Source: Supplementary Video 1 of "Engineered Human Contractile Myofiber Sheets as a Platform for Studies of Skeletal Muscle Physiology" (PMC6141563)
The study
The authors build a sheet of human muscle cells as a tissue model. Human skeletal muscle myoblasts are grown on a surface with 50 µm stripes meant to orient them, human dermal fibroblasts are added, and the cell layer is transferred to a fibrin gel containing Matrigel and kept in differentiation medium to form myofibers. The authors then test its function, drug response and response to repeated stimulation.

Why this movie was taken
It is part of the basic functional test of the sheet. Electrical pulses (10 V; 10 ms each according to the methods) are applied through two carbon electrodes in the medium at 0.5, 1, 2 and 15 Hz. Phase contrast, no fluorescent marker, grey levels only; camera rate 30 frames/s. Field of view 1066 x 800 µm. Text cards with the stimulation frequency appear in the file; the first reads 0.5 Hz. No clock is known, and the exact age of this sheet is not stated (typical culture about 3 weeks of differentiation).

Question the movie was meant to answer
Does the sheet move in response to electrical pulses, in which direction, and does any movement depend on pulse frequency?

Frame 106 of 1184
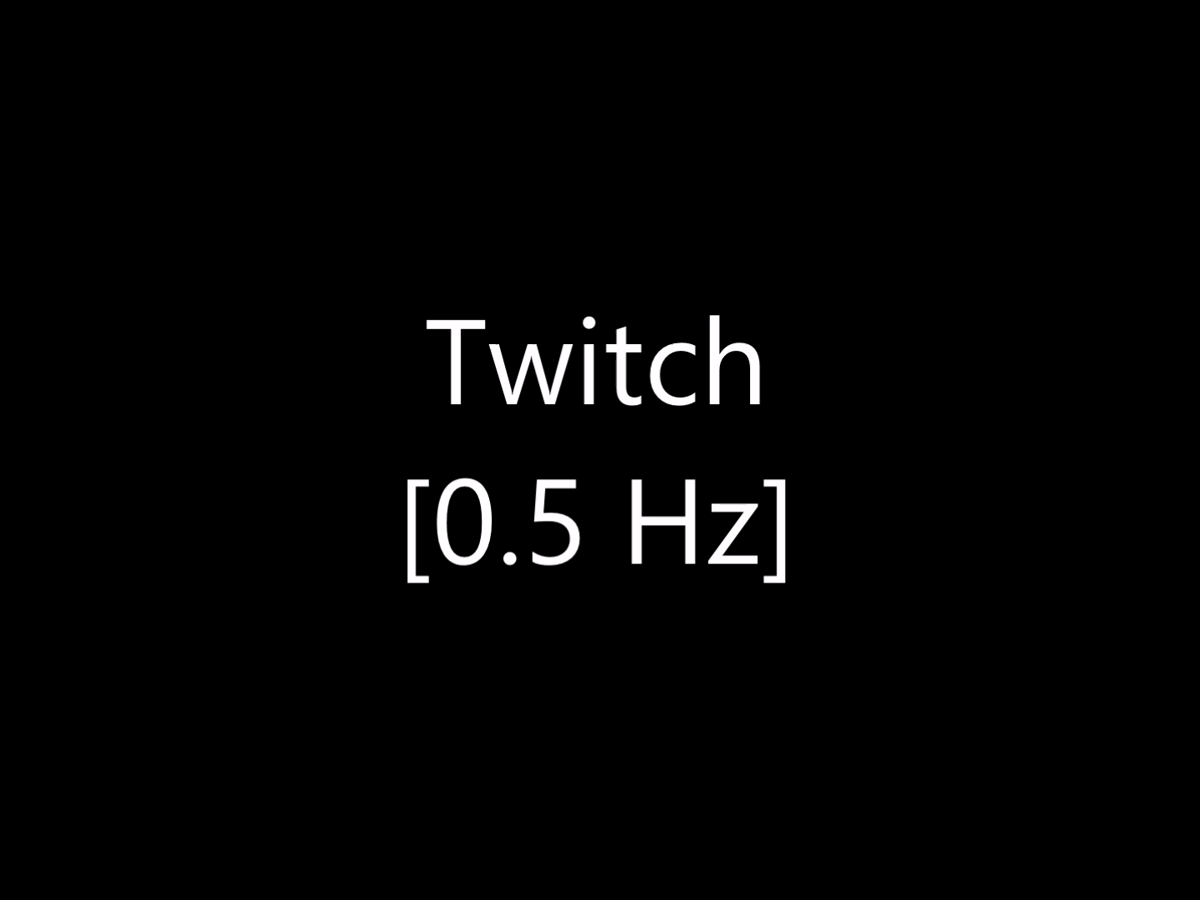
The system is a sheet of human skeletal myofibers on a soft fibrin-Matrigel gel. The myoblasts, lined up by the stripes, should have fused into multinucleated fibers running roughly in parallel, while dermal fibroblasts probably supply matrix and hold the layer together. The sheet has no motor neurons, so the field between the carbon electrodes has to stand in for the nerve. In mature muscle, a pulse that depolarizes the membrane opens sodium channels, and the action potential spreads into the T-tubules, where Cav1.1 triggers RyR1 to release calcium from the sarcoplasmic reticulum. Calcium binds troponin, myosin pulls on actin, and the fiber shortens along its axis until SERCA pumps the calcium back. The experiment asks whether these cultured fibers have that whole chain, whether their shortening adds up along one axis, and whether closely spaced pulses fuse.

The sheet's own state cannot be judged yet, because this frame is only a card reading "Twitch [0.5 Hz]"; fiber alignment, resting tension and any spontaneous contraction are all unseen. The card announces one pulse every 2 s. A skeletal twitch typically lasts a few hundred milliseconds or less, so competent fibers should relax fully between pulses, although "twitch" here is the authors' label, not yet an observation.

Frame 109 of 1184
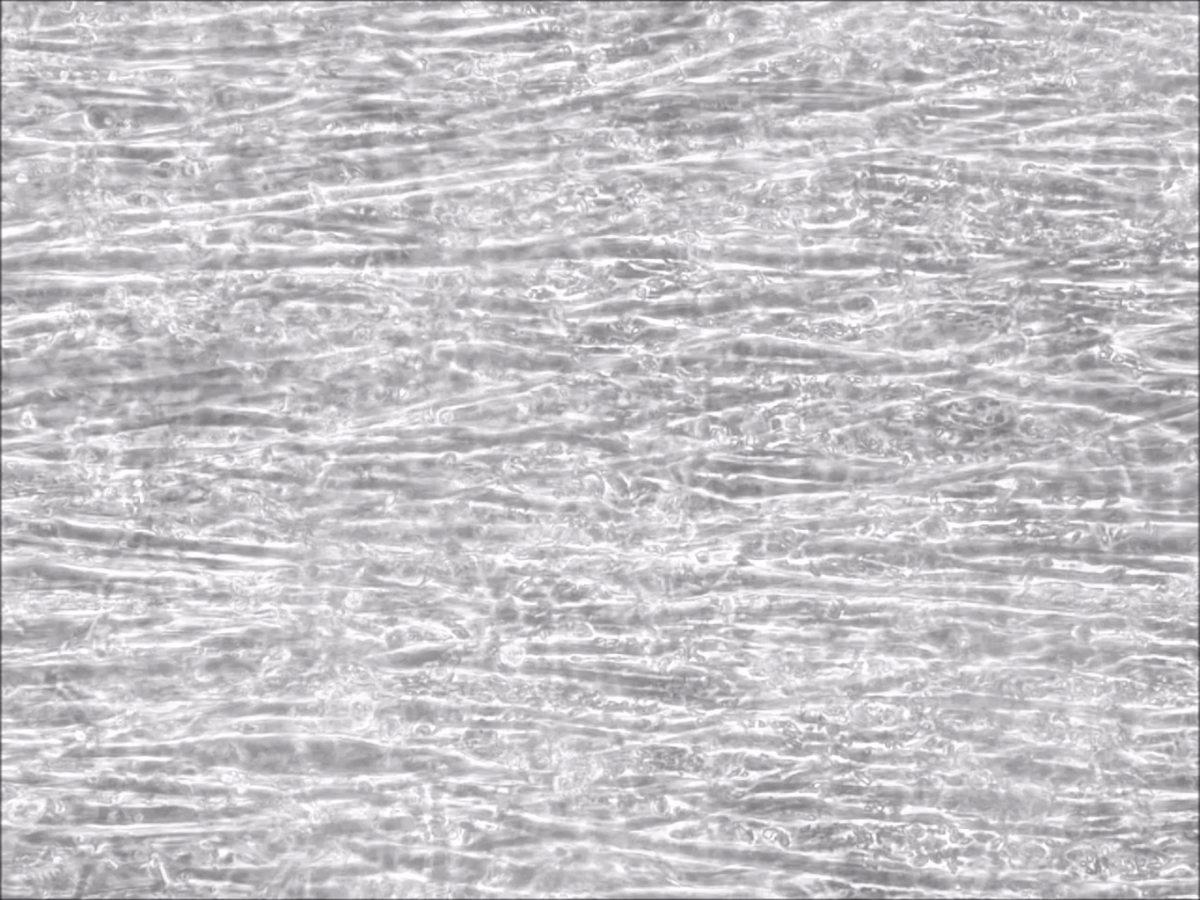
The myofibers are quiescent, and their order can now be judged: long, thin fibers, many traceable for hundreds of micrometres, run close to one axis, with a few crossing at shallow angles. The striped surface is gone, so the alignment it was meant to impose has apparently persisted on the gel, probably held by neighbouring fibers and by matrix from the fibroblasts. Most fibers look roughly 10–20 µm wide, and one swollen segment is broader. Rounded and granular cells lie among them and could be unfused myoblasts, fibroblasts or dying cells; phase contrast cannot separate these, nor show nuclei or sarcomeres here.

Over these three frames, about 0.1 s at camera rate, the fibers and the round cells between them hold position. That fits rest between pulses 2 s apart, but is far too short to exclude spontaneous contraction or show excitability. If the fibers are excitable, this layout predicts shortening mainly along their shared axis.

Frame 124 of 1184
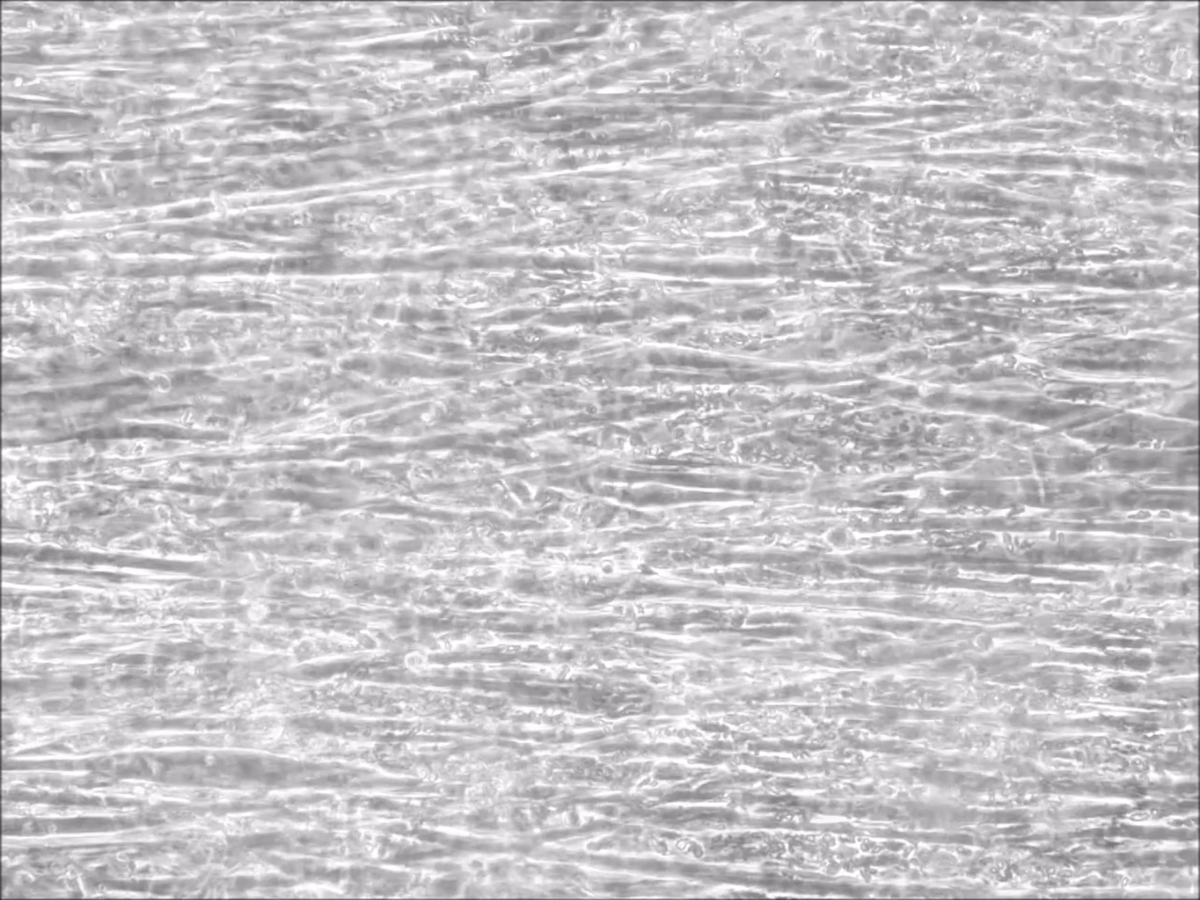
The myofibers have probably been triggered and are shortening together, as in the start of a twitch. They hold still for about 0.4 s, then within three frames (0.1 s or less at camera rate) the whole sheet jumps roughly 65–85 µm along the fiber axis, with little sideways movement. So fast an onset fits calcium release and crossbridge cycling, and is far too quick for cell migration or gel remodelling.

Fibers and the round cells between them travel the same way by similar distances. The round cells are therefore probably carried passively, through matrix and cell contacts. Because spacing within the field changes little, most of the displacement likely sums shortening over a longer stretch of sheet, pulling this region toward one side. Some fibers also look softer, from motion or a shift out of focus.

No pulse marker is visible, and a stage jolt could also shift everything together. Relaxation back to the resting position, repeated every 2 s, would establish a stimulated twitch.

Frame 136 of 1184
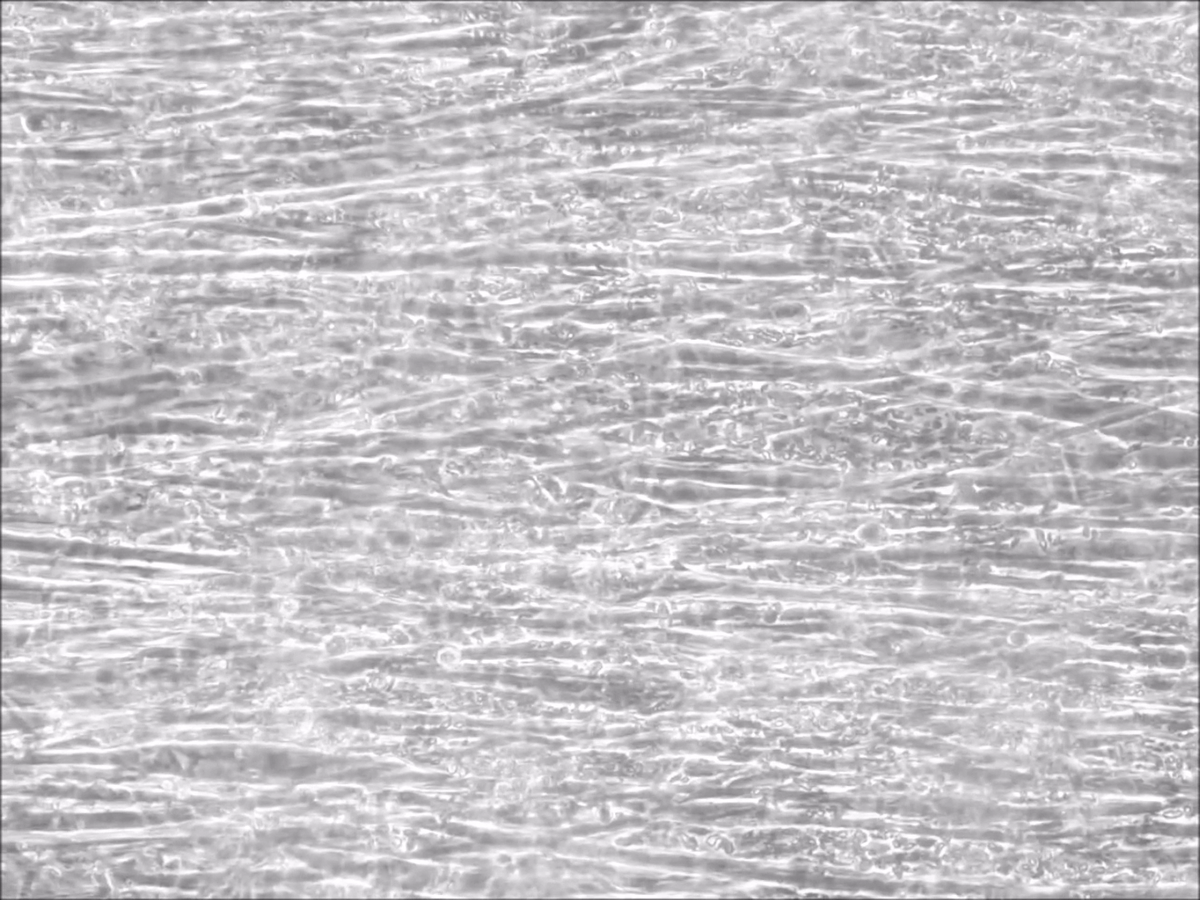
The myofibers pass their peak of shortening and begin to relax, which strengthens the twitch reading. The sheet creeps on to a peak about 95 µm from rest near frame 127, having nearly exhausted its pull, then reverses along the fiber axis and recovers about 30 µm by frame 136, roughly a third of the full excursion. This return takes about 0.3 s, several times slower than the onset. Such asymmetry fits abrupt calcium release followed by slower SERCA uptake and crossbridge detachment, with the stretched gel and matrix probably supplying the restoring force; motion alone cannot say which limits the rate. It also makes a simple stage jolt less likely.

Fibers and round cells return together by nearly equal distances across the field, so most of the length change still lies outside it and the sheet remains mechanically coupled. Recovery is incomplete, but over a second should remain before the next pulse. At this pace, 15 Hz pulses, 67 ms apart, should leave too little time to relax and would probably fuse.

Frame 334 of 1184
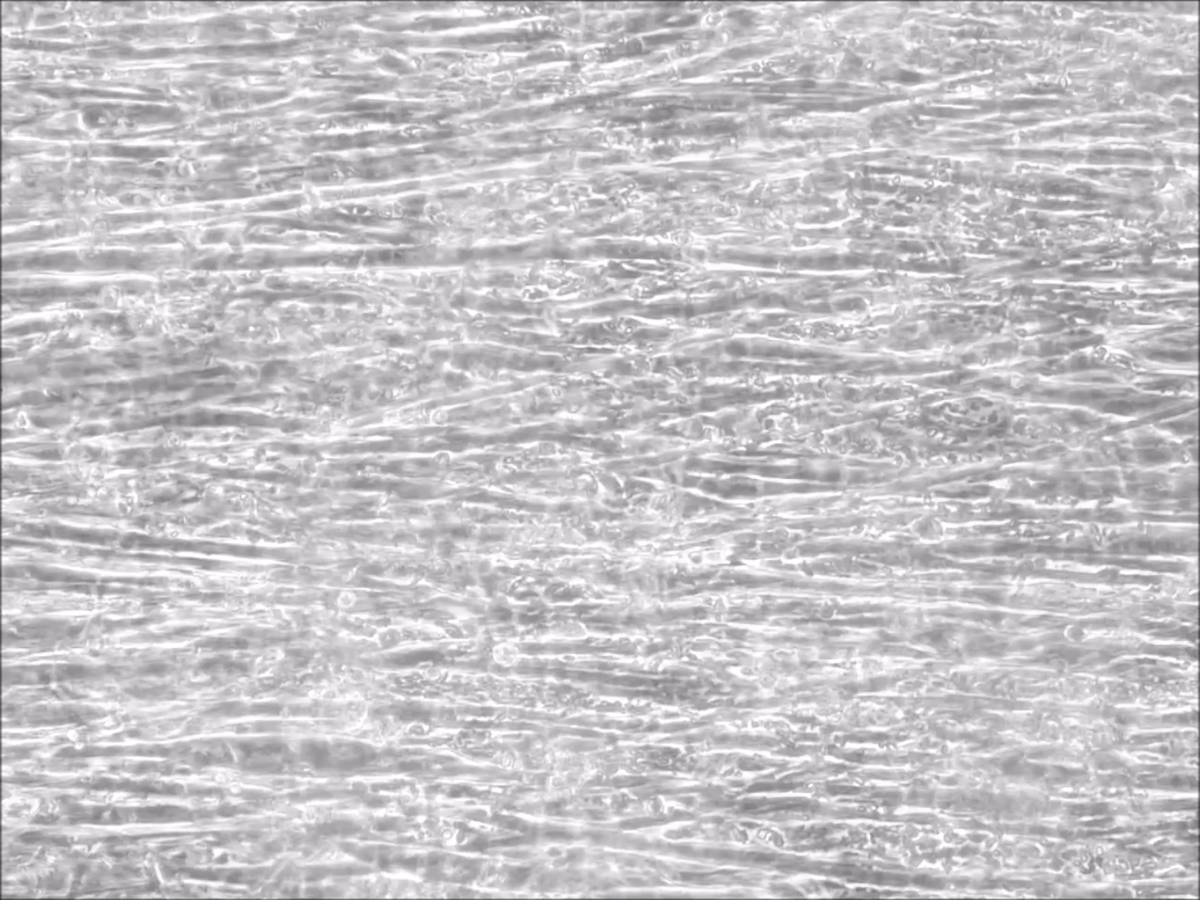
The myofibers finish relaxing and then twitch three more times at the paced interval, which makes stimulation the likely driver. The first twitch falls from its 95 µm peak to within about 10 µm of rest in roughly 0.7 s, moving fastest mid-return, then creeps to within 3 µm of rest before the next pull. That course fits calcium falling as SERCA clears it and crossbridges detaching, with stretched gel and matrix probably pulling the sheet back.

New pulls begin just after frames 181, 241 and 301, each 60 frames (2.0 s) after the last, exactly as 0.5 Hz predicts. A stage jolt or spontaneous twitching would hardly keep that interval, although no pulse marker is visible. Each pull again takes about 0.2 s and carries fibers and round cells together, with only 7–9 µm of sideways drift.

The excursions shrink slightly, from 95 to about 89, 85 and 83 µm. This could be early fatigue, slightly smaller calcium release or softening of the contact with the gel; motion cannot separate them. At frame 334 the last twitch has almost relaxed, about 6 µm short of the original rest and still creeping. At this rate, 2 Hz pulses should already arrive before recovery is complete.

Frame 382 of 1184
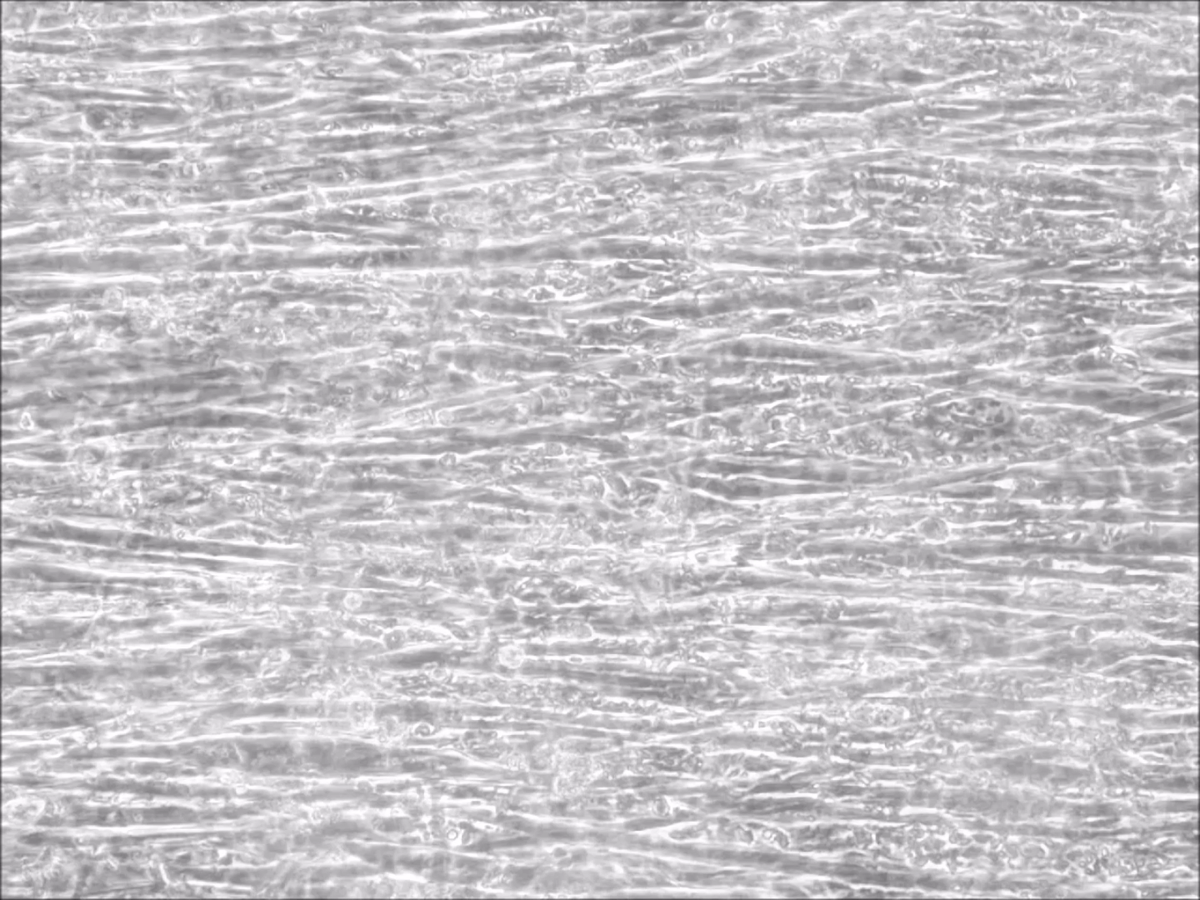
The myofibers have now returned fully to their original rest, with no twitch caught in this interval. A "Twitch [1.0 Hz]" card separates the two views, so the recording was cut and the real time between them is unknown. The same fibers and round cells keep their spacing and lie about 5 µm further in the relaxing direction than at the end of the 0.5 Hz clip, within about 1 µm of where they stood before the first twitch. The small residual shortening at the end of that clip was therefore probably the slow tail of relaxation, completed during the unseen gap. The 0.5 Hz contractions have left no measurable contracture and no obvious tearing or detachment.

Pulses should now come every second. If relaxation still takes about 0.6 s, SERCA should have just enough time to clear most of the calcium, so 1 Hz should probably give separate, full-sized twitches with a shorter rest between them.

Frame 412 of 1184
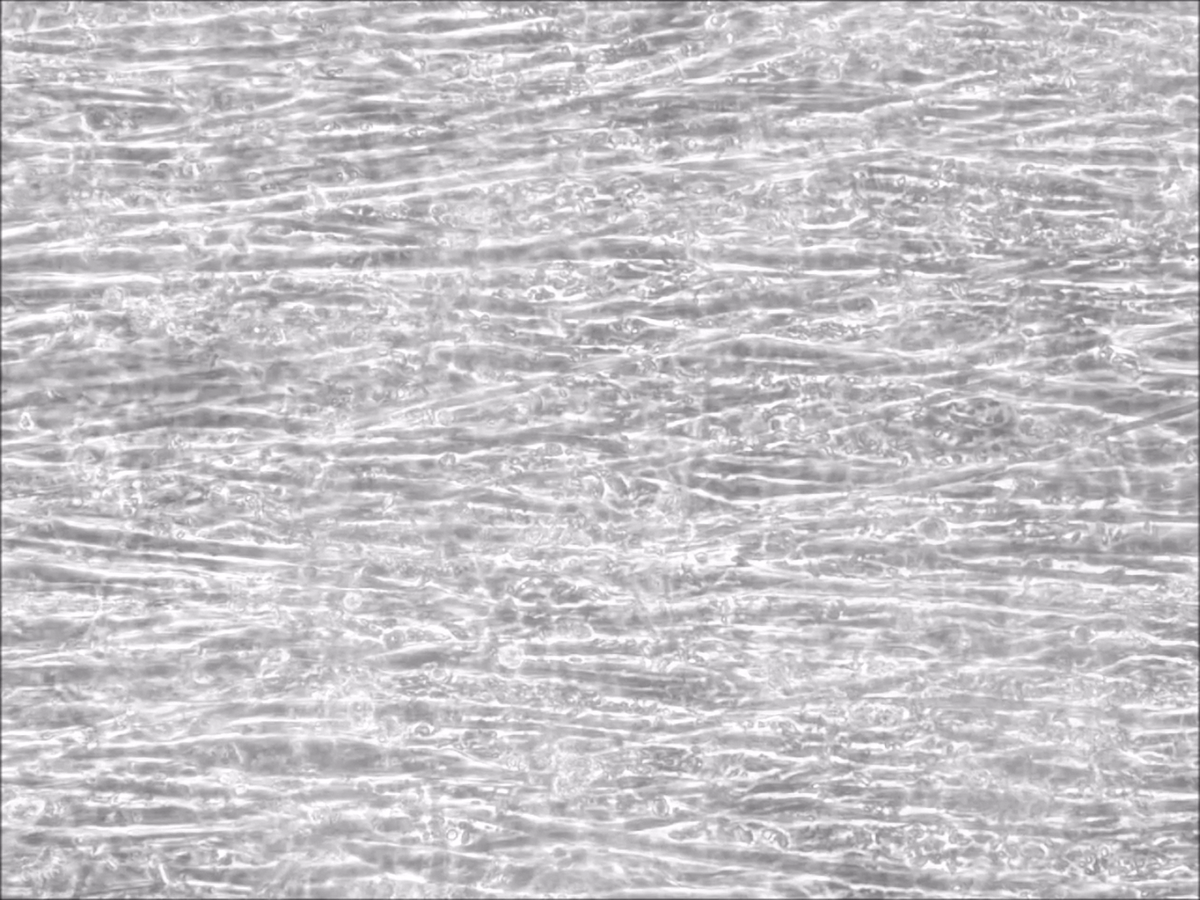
The myofibers stay at rest, with no twitch for 30 frames, about 1 s at camera rate. Fibers and round cells keep their positions along the fiber axis to well under 1 µm, and a contraction like the earlier ones, lasting roughly 0.7 s or more, could hardly have gone unnoticed.

With 1 Hz pacing already running, such twitches should leave only about 0.3 s of rest per cycle. The likeliest reading is therefore that stimulation has not yet started in this clip, so my expectation of a twitch every second does not yet apply from its opening. A missed response is possible, but no pulse marker is visible to test it.

The quiet also shows no spontaneous beating over this second, which modestly favours pulse-driven contraction. The sheet does not move any further in the relaxing direction, so it has reached a stable resting length with no tail of relaxation left.

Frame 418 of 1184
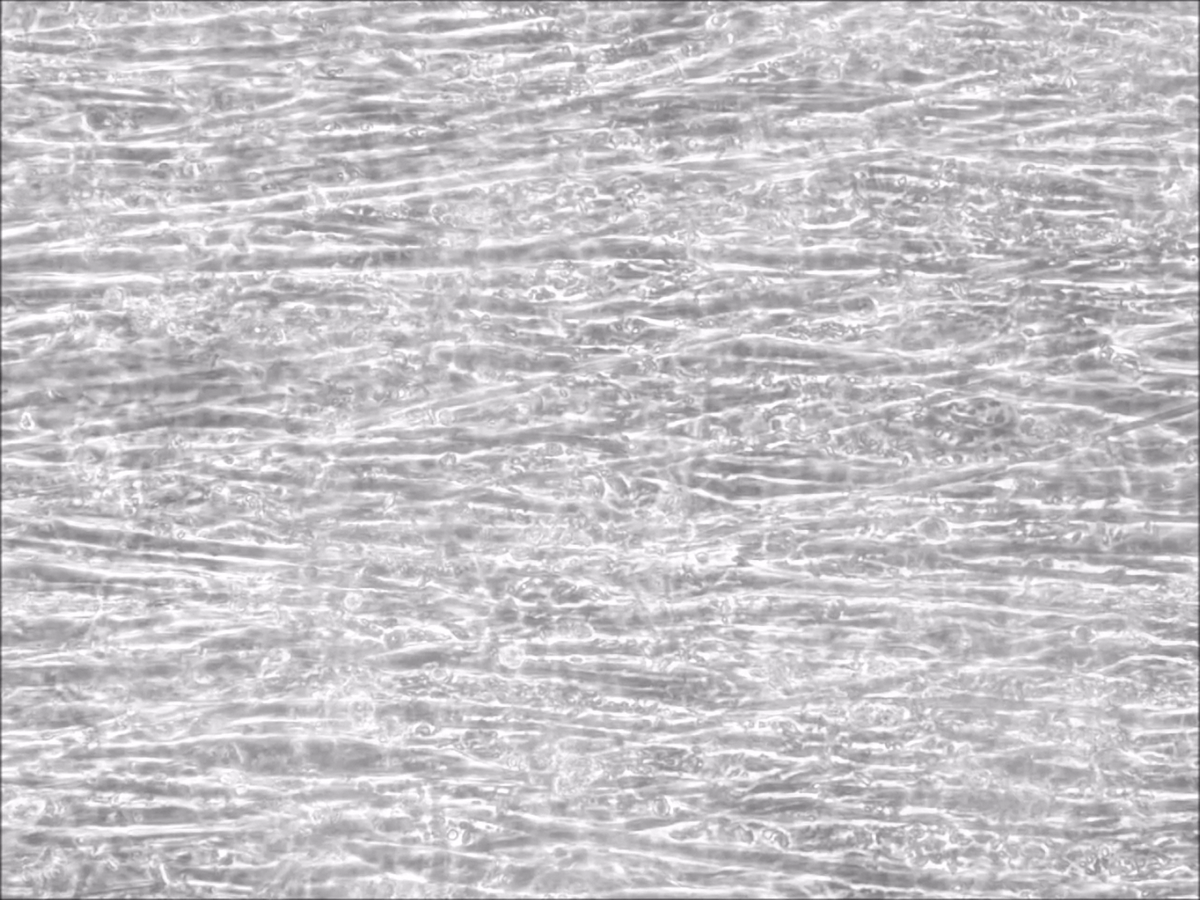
The myofibers are still at rest. Fibers and the round cells between them hold their places along the fiber axis for another six frames (about 0.2 s), with no shift above frame-to-frame flicker and none of the abrupt pull seen at 0.5 Hz.

Quiet in this clip now spans about 1.2 s at camera rate, longer than one full 1 Hz cycle. If pacing were already running, at least one pulse should have fallen inside that window, so the pulses have probably not begun. Failure to respond is less likely, because the same fibers relaxed fully after the 0.5 Hz run and show no damage, but without a pulse marker it cannot be ruled out. The unchanging length also suggests that resting calcium is low enough to avoid any growing contracture, though calcium itself is not measured here.

